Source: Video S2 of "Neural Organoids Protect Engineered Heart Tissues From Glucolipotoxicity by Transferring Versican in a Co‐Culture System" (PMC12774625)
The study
The authors grow engineered heart tissues and neural organoids, alone or together, in medium with normal or raised glucose and fatty acid, and test how each condition affects the heart cells. They also test the effect of adding the extracellular matrix protein versican.

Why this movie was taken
It is the normal glucose, normal fatty acid (NGNF) control, with no added palmitic acid; companion movies show high glucose/high fatty acid with and without versican. The cells are neonatal rat cardiomyocytes loaded with Fluo-4 AM, a dye that brightens when intracellular calcium rises (shown in grey). Single panel; a printed arrow marks the cells labelled "neonatal rat cardiomyocytes". Imaged at 37°C on a Leica THUNDER widefield microscope with a 20x objective, 10 frames per second when acquired. No clock is printed, many file frames are repeats, and playback speed relative to real time is not stated. The exact control glucose level for this movie is unclear. Scale bar 25 µm.

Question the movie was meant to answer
How does the calcium signal in these cells behave over time in the control medium?

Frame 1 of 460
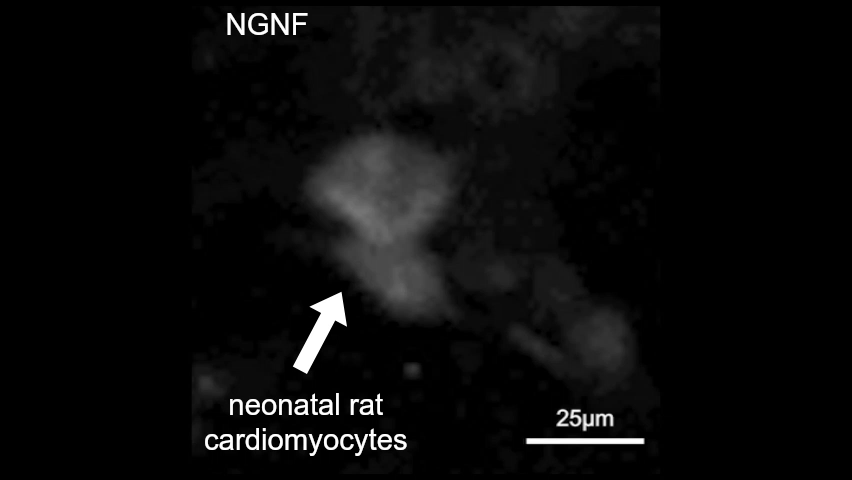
Neonatal rat cardiomyocytes run on a calcium cycle that links each action potential to a contraction. In heart muscle generally, depolarisation opens L-type channels, the entering calcium triggers ryanodine receptors to release more from the sarcoplasmic reticulum, and the rise activates the myofilaments. SERCA then pumps calcium back into the store while the sodium–calcium exchanger expels the rest, so the cell relaxes. In neonatal rodent cells the store is still sparse, so entry across the membrane carries more of the load [PMC11432613], and many of these cells beat spontaneously. Fluo-4 reports the cytosolic side of this cycle. As the control without added palmitic acid, this movie tests whether the cells cycle calcium regularly and recover fully between beats, the baseline for judging fuel overload and versican.

Here the arrowed cells, a two-lobed group about 40 µm long and probably two touching cells, hold a clear Fluo-4 signal spread through their cytoplasm, with fainter neighbours nearby, one with a visible thin process. One frame cannot tell diastolic rest from the rise, peak or tail of a transient. The brighter band along one edge of the upper lobe could reflect thickness or dye loading as easily as local calcium, since widefield light sums the whole cell depth.

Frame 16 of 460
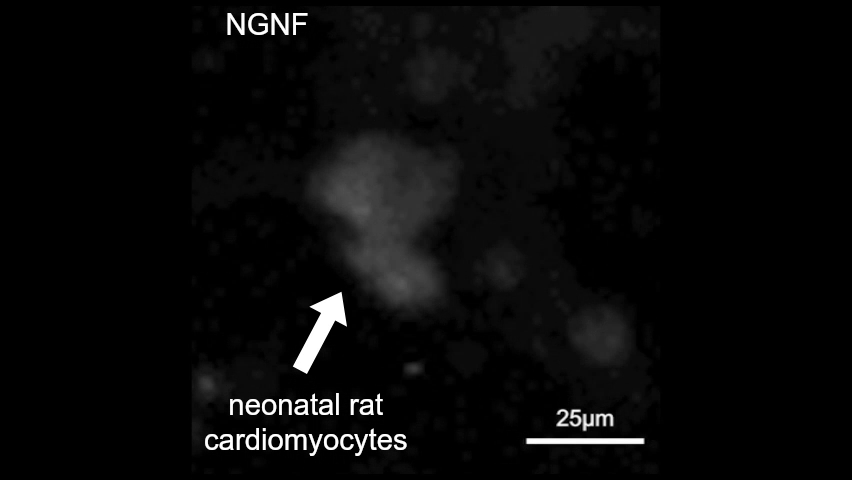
The arrowed cardiomyocytes are clearing calcium from their cytosol after passing the peak of a transient. Fluo-4 first rises very slightly in both lobes, then falls steadily, and the upper lobe has lost more than half of its signal swing. The first frame therefore caught the cells just before their peak, not at diastolic rest. A fall of this kind is expected once SERCA and the sodium–calcium exchanger remove calcium faster than it enters, and the cells may still not have reached their minimum.

The upper lobe dims most, including its bright edge band, while the lower lobe keeps relatively more signal. That could mean uneven clearance, but the cells' outlines also shift slightly, so mechanical relaxation or a focus change may contribute. The neighbour dims along with the pair, which would fit linked beating, although bleaching or a change in illumination would also lower everything together. Its thin process fades from view well before its cell body does. A return to the earlier brightness would favour calcium cycling over bleaching.

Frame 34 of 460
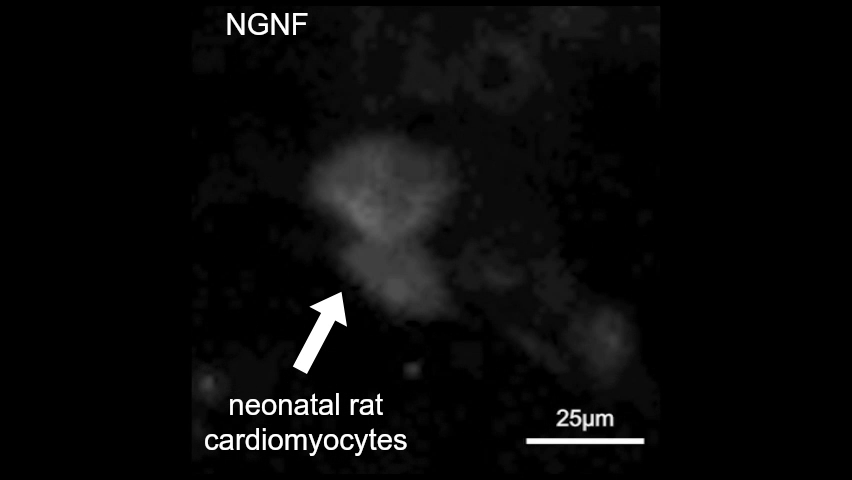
The arrowed cardiomyocytes have started a new calcium transient. Their Fluo-4 signal kept sinking slowly until just before this frame, then jumped in both lobes within a few file frames. That slow fall and abrupt rise is the asymmetry expected of a heart cell: channel entry and store release act quickly, while SERCA and the sodium–calcium exchanger need longer to clear the load. The recovery argues against bleaching as the main cause of the earlier fall, and the small speck below the cells does not brighten with them, which argues against a lamp change.

The neighbour brightens and its thin process reappears in the same step, so the cells are probably activated together, perhaps through gap junctions, though no contact between them is resolved. The upper lobe's outline and internal texture also change, which would fit contraction, and that movement or a focus shift may add to the signal. This may not yet be the peak.

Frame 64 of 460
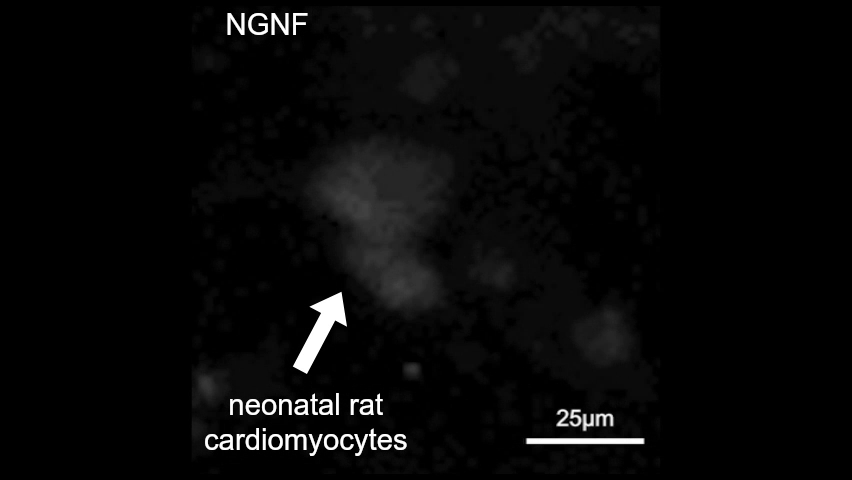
The cardiomyocytes have completed the upstroke and cleared most of that calcium again. Fluo-4 in both lobes climbed by roughly another third of its rise after the previous frame, so that frame did catch the cells before their peak. The signal then fell, at first clearly and later only slightly between frames. Such a flattening tail is expected when SERCA and the sodium–calcium exchanger lose substrate as cytosolic calcium drops, until removal nearly balances leak and entry; dye buffering may stretch it. The cells are now probably close to diastolic calcium.

The upper lobe again dims more than the lower one, as in the first decline, so this difference looks like a stable property of the two lobes, perhaps unequal clearance, resting calcium or dye load. The neighbour falls along with them, supporting shared activation. Its thin process fades earlier than the cell bodies, perhaps because its high surface-to-volume ratio speeds export, though thinness or refocusing as the cells move could also hide it. The steady speck below still argues against lamp drift.

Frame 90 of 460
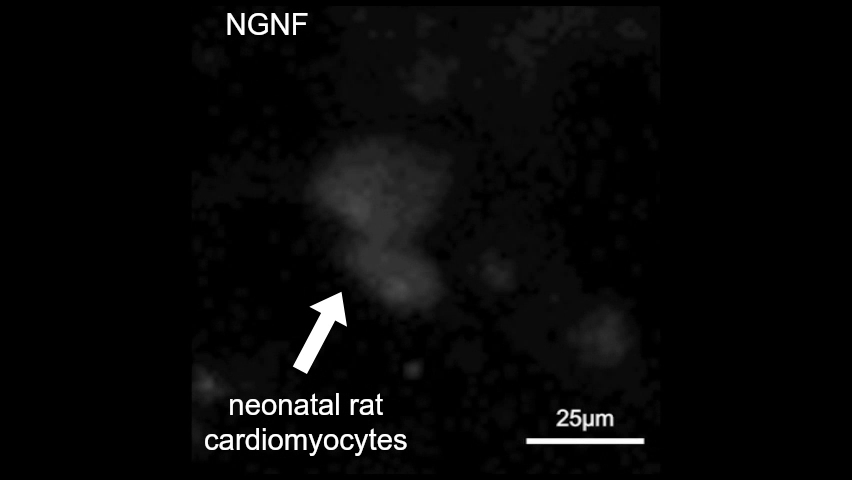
The cardiomyocytes fire a second full calcium transient and clear most of it again, so they are beating repetitively. The upstroke comes within a few file frames, right after the near-diastolic low, and about 32 file frames after the previous one. That fits pacemaker-like depolarisation, their own or passed on by a coupled cell, though two upstrokes cannot establish regularity. Fluo-4 then falls over a much longer stretch to near the previous minimum, so calcium removal seems to keep pace with entry and release from beat to beat.

The upper lobe rounds up and its outline widens at the upstroke, then shrinks back roughly as the signal falls. That would fit contraction and relaxation, though the shape change is too closely timed to Fluo-4 to show which leads. The lower lobe seems to peak slightly later, perhaps a conduction delay or refocusing. The neighbour and fainter cells beyond the upper lobe brighten in the same step. The neighbour's process, visible only near the peak, points toward the lower lobe's tip, a possible route for coupling, although no junction is resolved.

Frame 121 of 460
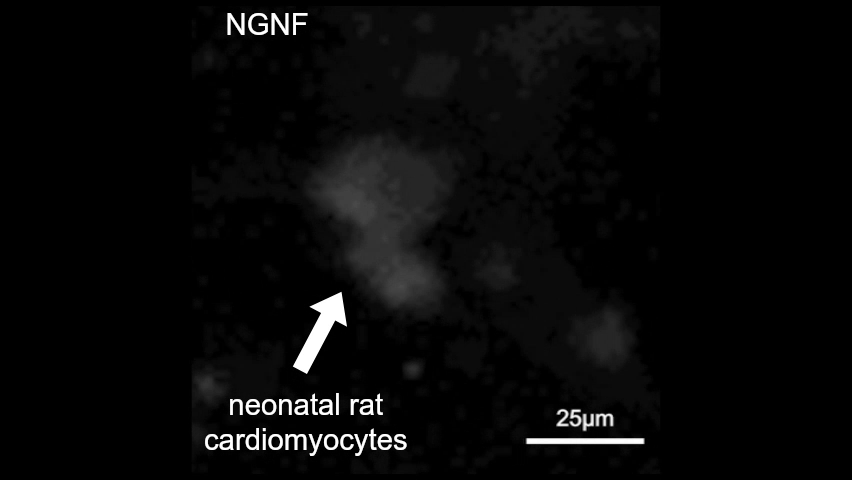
The cardiomyocytes fire a third transient about 33 file frames after the second, close to the earlier spacing. Beating therefore looks roughly regular, as a steady pacemaker would produce. Each beat spans about twelve distinct pictures; if each is one acquired frame, that is about 1.2 s, but the real rate stays unconfirmed. Fluo-4 reaches its low, rises within a few file frames to a height similar to before, then falls slowly back almost to the level before the upstroke. Similar peaks and lows fit calcium removal balancing entry and release on each beat, with no obvious build-up.

The upper lobe again rounds up first, and its two bright edges converge on the junction with the lower lobe, which gives a step in signal there and would suit two touching cells. The neck itself is wider than at the low, so this is not a constriction. The outline starts to shrink around the peak, perhaps slightly before the signal falls, but the difference is too small to separate relaxation from refocusing. The lower lobe again peaks slightly later. The neighbour rises in step, and its process reappears briefly, again fitting shared activation.

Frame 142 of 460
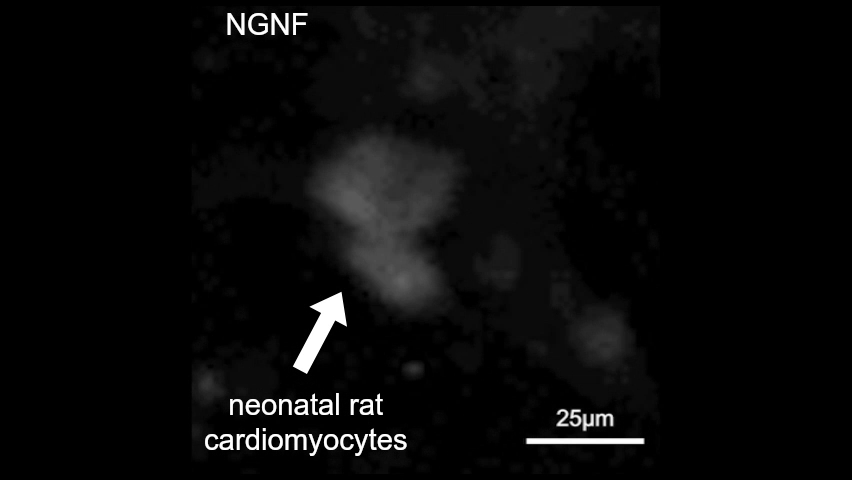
The cardiomyocytes fire a fourth transient about 33 file frames after the third, so the intervals so far all lie at 32 to 33, supporting a steady pacemaker. Calcium kept draining from both lobes until the upstroke, with no visible ramp beforehand. That fits abrupt triggering by an action potential better than a slow cell-wide leak, although small local releases would be missed at this resolution.

After a short plateau near the peak, Fluo-4 drops noticeably within about three file frames, far faster than along the preceding tail. Removal therefore looks fastest when calcium is high, as expected for SERCA and the sodium–calcium exchanger. The upper lobe's rounded, widened outline shrinks back during this drop, so its relaxation and its calcium clearance run nearly together. The lower lobe again holds its brightness longer. The neighbour and the cells beyond the upper lobe rise with the pair, and the neighbour's process shows only around the peak, again fitting shared activation.

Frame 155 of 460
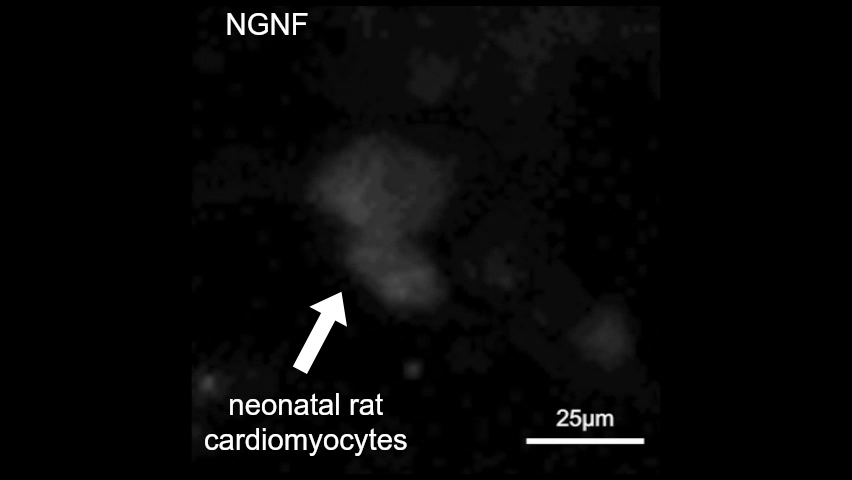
The cardiomyocytes are in the recovery phase of the fourth beat, emptying calcium from the cytosol with no new release. Fluo-4 falls steadily through both lobes while their outlines stay nearly the same, so most of the shape change was already over and this dimming is better explained by calcium removal than by movement. The upper lobe, including its edge band, again loses more signal than the lower one. The neighbour fades more modestly and the speck below the pair stays about as bright, which fits clearance within the cells rather than a lamp change.

This phase probably prepares the next beat. SERCA refills the store, while the sodium–calcium exchanger brings in three sodium ions for each calcium it expels. In pacemaker cells, that inward current helps push the membrane toward threshold; it may do so here, but Fluo-4 does not report voltage.

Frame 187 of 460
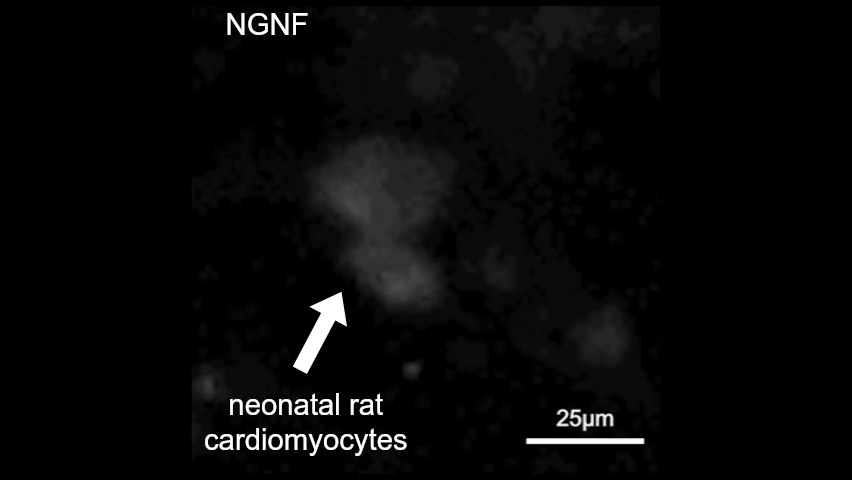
The cardiomyocytes complete a fifth calcium transient and are well into its recovery, so the control rhythm holds. Fluo-4 first sinks to its low, then rises steeply in both lobes about 33 file frames after the fourth upstroke, and has now fallen back to about the previous frame's level. Peaks show no obvious strong–weak alternation, and no second rise interrupts the decay. Both fit a store that refills and release channels that recover before each trigger, though small differences or local releases could be missed. Spontaneous pacemaking remains likely, but electrical pacing is not ruled out by the background.

The upper lobe is roundest and widest early in the beat, then returns to its resting outline as Fluo-4 falls, again fitting contraction and relaxation paced by the transient. The neighbour's process appears with the upstroke and near the peak can be followed almost to the lower lobe's tip. That strengthens it as a possible coupling route, though a junction is still unresolved.

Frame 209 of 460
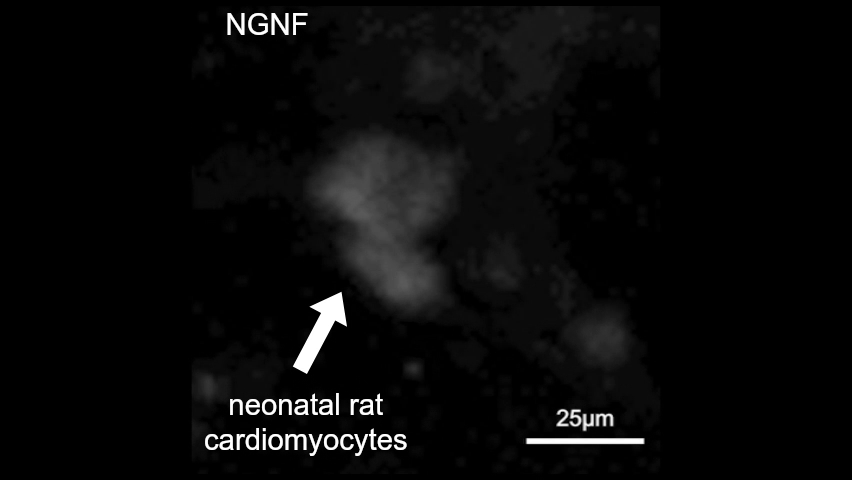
The cardiomyocytes fire a sixth calcium transient and are now in its early recovery, with both lobes still well above their low. The upstroke comes about 34 file frames after the fifth, close to the established spacing, so the control rhythm shows no clear drift. Before it, Fluo-4 fades only slightly over about ten file frames. Removal is then nearly balanced by leak and entry, so the cells probably spend this stretch close to diastolic calcium, when release channels and membrane channels can recover for the next trigger.

At the upstroke, the upper lobe rounds and brightens along both edges that converge on its junction with the lower lobe. Contraction may thicken the cell there, adding to the calcium signal. Its outline has since shrunk back partway, while the lower lobe again keeps its brightness longer.

Around the peak, the lower lobe's tip tapers into a faint strand that lines up with the neighbour's process. This makes a physical bridge more likely, although simultaneous brightening still cannot prove that current passes through it.

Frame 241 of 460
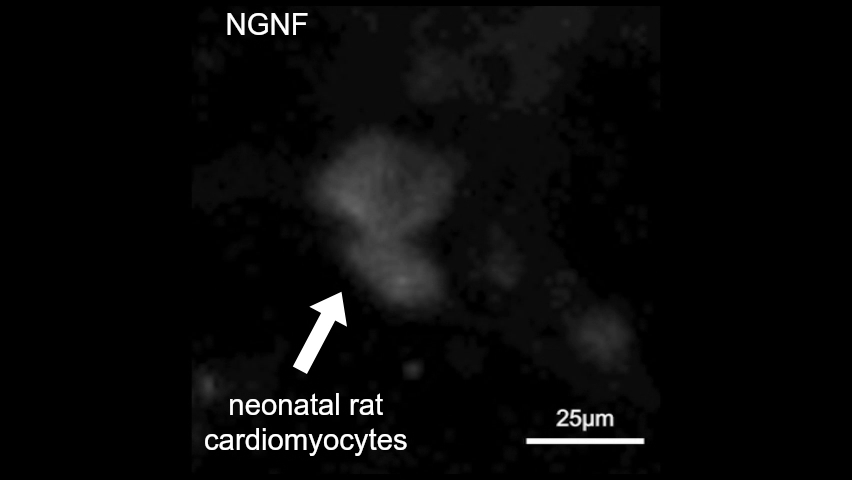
The cardiomyocytes finish clearing the sixth transient, then fire a seventh and are already in its early recovery. Fluo-4 falls through both lobes, nearly levels off, then jumps within about six file frames. The upstroke comes about 32 file frames after the last, so the control rhythm continues. The low just before it resembles earlier lows, again fitting complete removal on each beat. That matters because SERCA burns ATP directly and the exchanger relies on a sodium gradient that ATP maintains, so these cells probably have enough energy for the task.

The neighbour and its process brighten at the upstroke. The process is gone again about ten file frames later, when both lobes have lost about half of their rise but the neighbour's body still shines well above its low.

Near the lower lobe's tip, a small spot stays brighter than its surroundings through both declines. A nucleus could do this, since nuclear calcium in neonatal mouse heart cells peaks later and decays more slowly than cytosolic calcium [PMC4405540]. Greater thickness or dye loading could also explain it, and no nuclear marker is present.

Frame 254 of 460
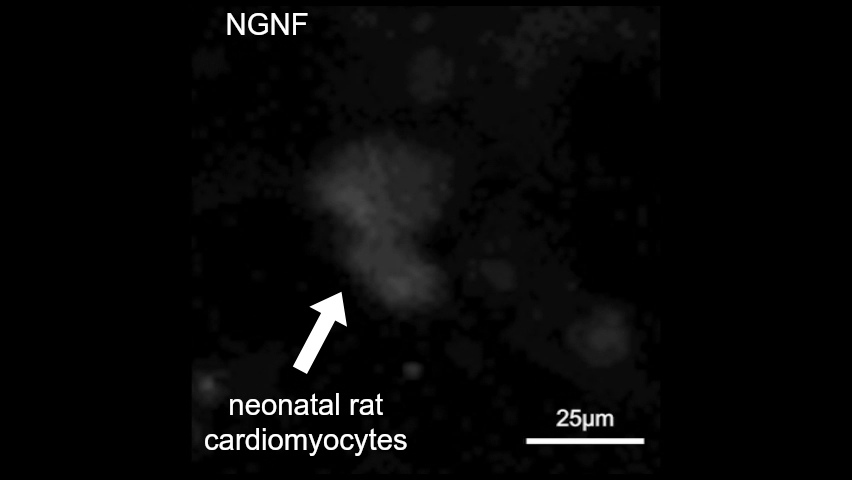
The cardiomyocytes clear most of the seventh transient's calcium, with no new release interrupting the decline. Fluo-4 drops most clearly early in this stretch, then more gradually, again fitting SERCA and the sodium–calcium exchanger slowing as their substrate runs down. The pair's outlines change little, so calcium removal explains the dimming better than movement, and the speck below holds its brightness while the neighbour fades modestly.

Within the upper lobe, the side away from the edge band falls to a faint haze, while the band remains its brightest part. Because the band stands out at both high and low calcium, it more likely marks thicker cytoplasm or heavier dye loading than a persistent calcium hotspot.

The small spot in the lower lobe again stands out more as its surroundings dim. In the beats so far it gives up its rise on the same time course as the cytoplasm beside it and simply starts from a higher low. That fits extra thickness or dye better than a slowly clearing nucleus.

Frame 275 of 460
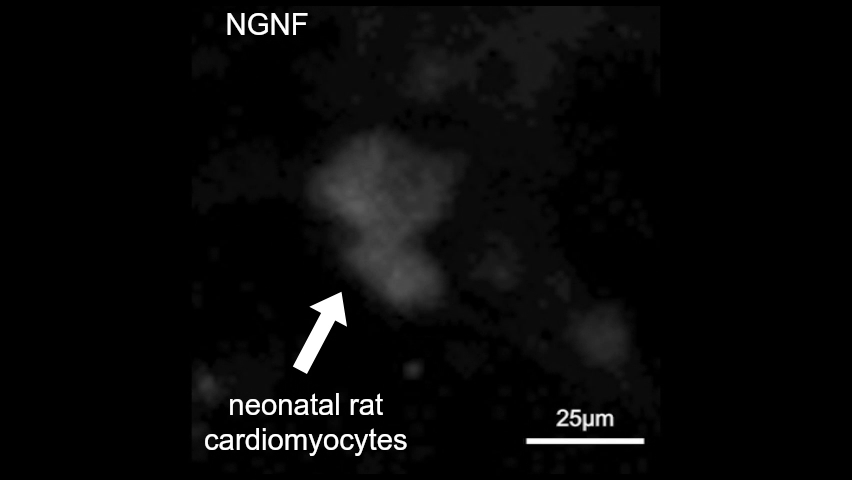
The cardiomyocytes fire an eighth calcium transient and are now in its early recovery. Fluo-4 sinks a little further in both lobes, then climbs within about eight file frames, a little over 30 after the previous upstroke. The control rhythm therefore continues, with no obvious dropped or extra beat.

This upstroke is caught partway: both lobes stand about a quarter of the way up in one step, then reach most of their height in the next. The upper lobe's outline has already begun to widen in that first step. Tension may start to build early in calcium release, but a single exposure that straddles the trigger would mix rest and beat in the same way, so this step cannot time contraction against calcium. The outline shrinks back as the signal falls, while the lower lobe again holds its brightness longer.

Near the peak, an oval patch in the upper lobe stays dimmer than the cytoplasm around it. It could be a nucleus, where calcium rises later in other cardiomyocytes, or simply a thinner region. The neighbour's process appears after the partial rise and fades before the cell bodies, as in earlier beats.

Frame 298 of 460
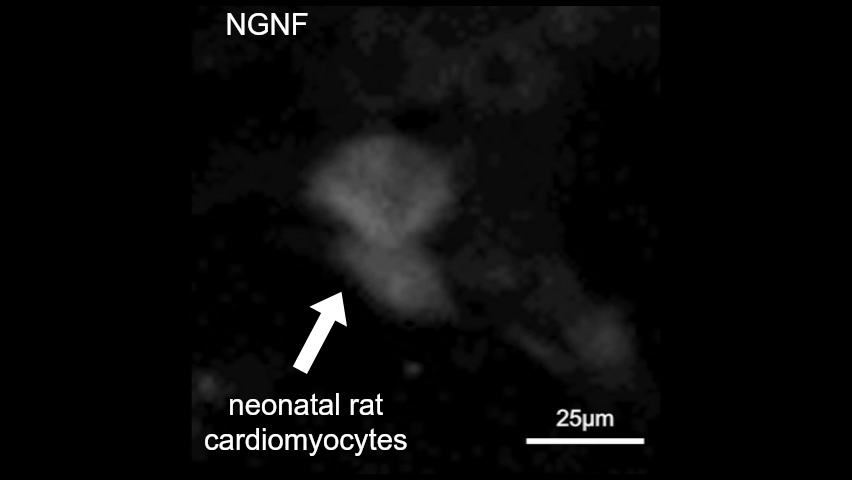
The cardiomyocytes empty the eighth transient and fire a ninth, which the current frame catches at or near its peak. Fluo-4 falls through both lobes to a low like earlier ones, then rises across two steps over a few file frames. The upstroke comes a little over 30 file frames after the last, so the control cells still return to their diastolic level and release a similar load on each beat.

Both lobes rise together: in the first step the upper lobe covers about two thirds of its rise and the lower lobe already more than half. The lower lobe trails only slightly, so any lag is at the limit of the frame rate; slower coupling, a slower release or refocusing as the upper lobe rounds up could each produce it. The two bright edges of the upper lobe converge on the junction, and its outline widens.

The lower lobe's small spot stays brighter than its surroundings, yet rises in step with them. A nucleus with delayed calcium should lag, so thicker cytoplasm or heavier dye loading fits better. The neighbour and its process rise in the same upstroke, consistent with shared activation.

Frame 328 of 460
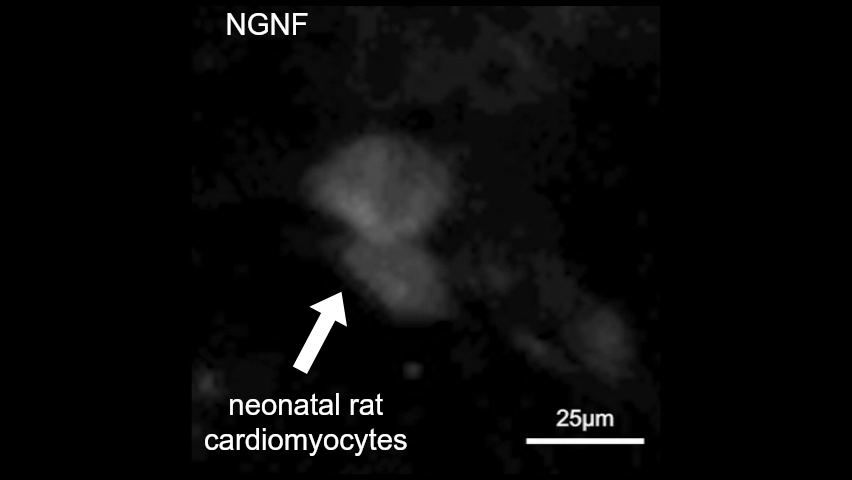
The cardiomyocytes clear the ninth transient and fire a tenth, now at or near its peak, so the control rhythm holds. Fluo-4 falls most between about 10 and 15 file frames after the previous frame, then more slowly to a low like earlier ones, and rises within about five, about 34 after the last upstroke. By this tenth beat the upper lobe's peaks and lows are both a few percent below those of the first beats, and the non-beating specks have faded similarly. Bleaching explains that shared drift better than a tiring store or weaker removal.

The lower lobe gained a little more signal after the previous frame. Now the upper lobe is again rounded and the brighter of the two, which fits a repeatable short lag, with refocusing still possible.

The neighbour and the fainter cells beyond the upper lobe rise in step. Those distant cells outline a dark oval that disappears at low calcium, perhaps a dim nucleus or a gap between cells. Their timing suggests activation reaches beyond the arrowed pair.

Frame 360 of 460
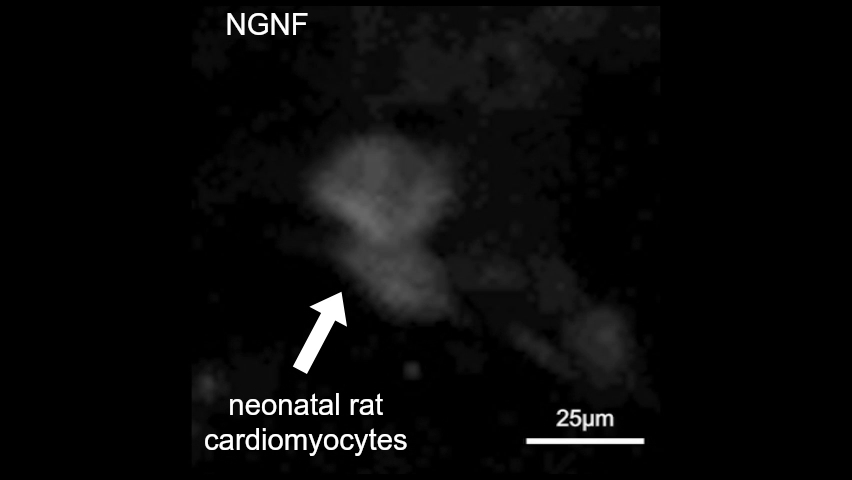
The cardiomyocytes clear the tenth transient and fire an eleventh, so release and removal still match from beat to beat. After a brief plateau, Fluo-4 falls in both lobes for some 20 file frames with no rise in between, to a low like earlier ones, then jumps within about five. This upstroke again comes about 32 file frames after the last, with no sign of a missed beat or a lengthening tail.

In the new beat, the upper lobe is again rounded and brightest along its edges, while the lower lobe's tip reaches about 3 µm further toward the neighbour than at the low. The pair may be pulling on that tip, or calcium may simply have made its thin end visible.

The neighbour's process fades well before anything else: it is nearly gone while the neighbour's body and the cells around the dark oval still hold most of their rise and then decline together. It starts to fade while its own cell body is still near peak. A simple detection limit would not do this, so the process probably shifts out of focus as the cells contract, or clears its calcium faster.

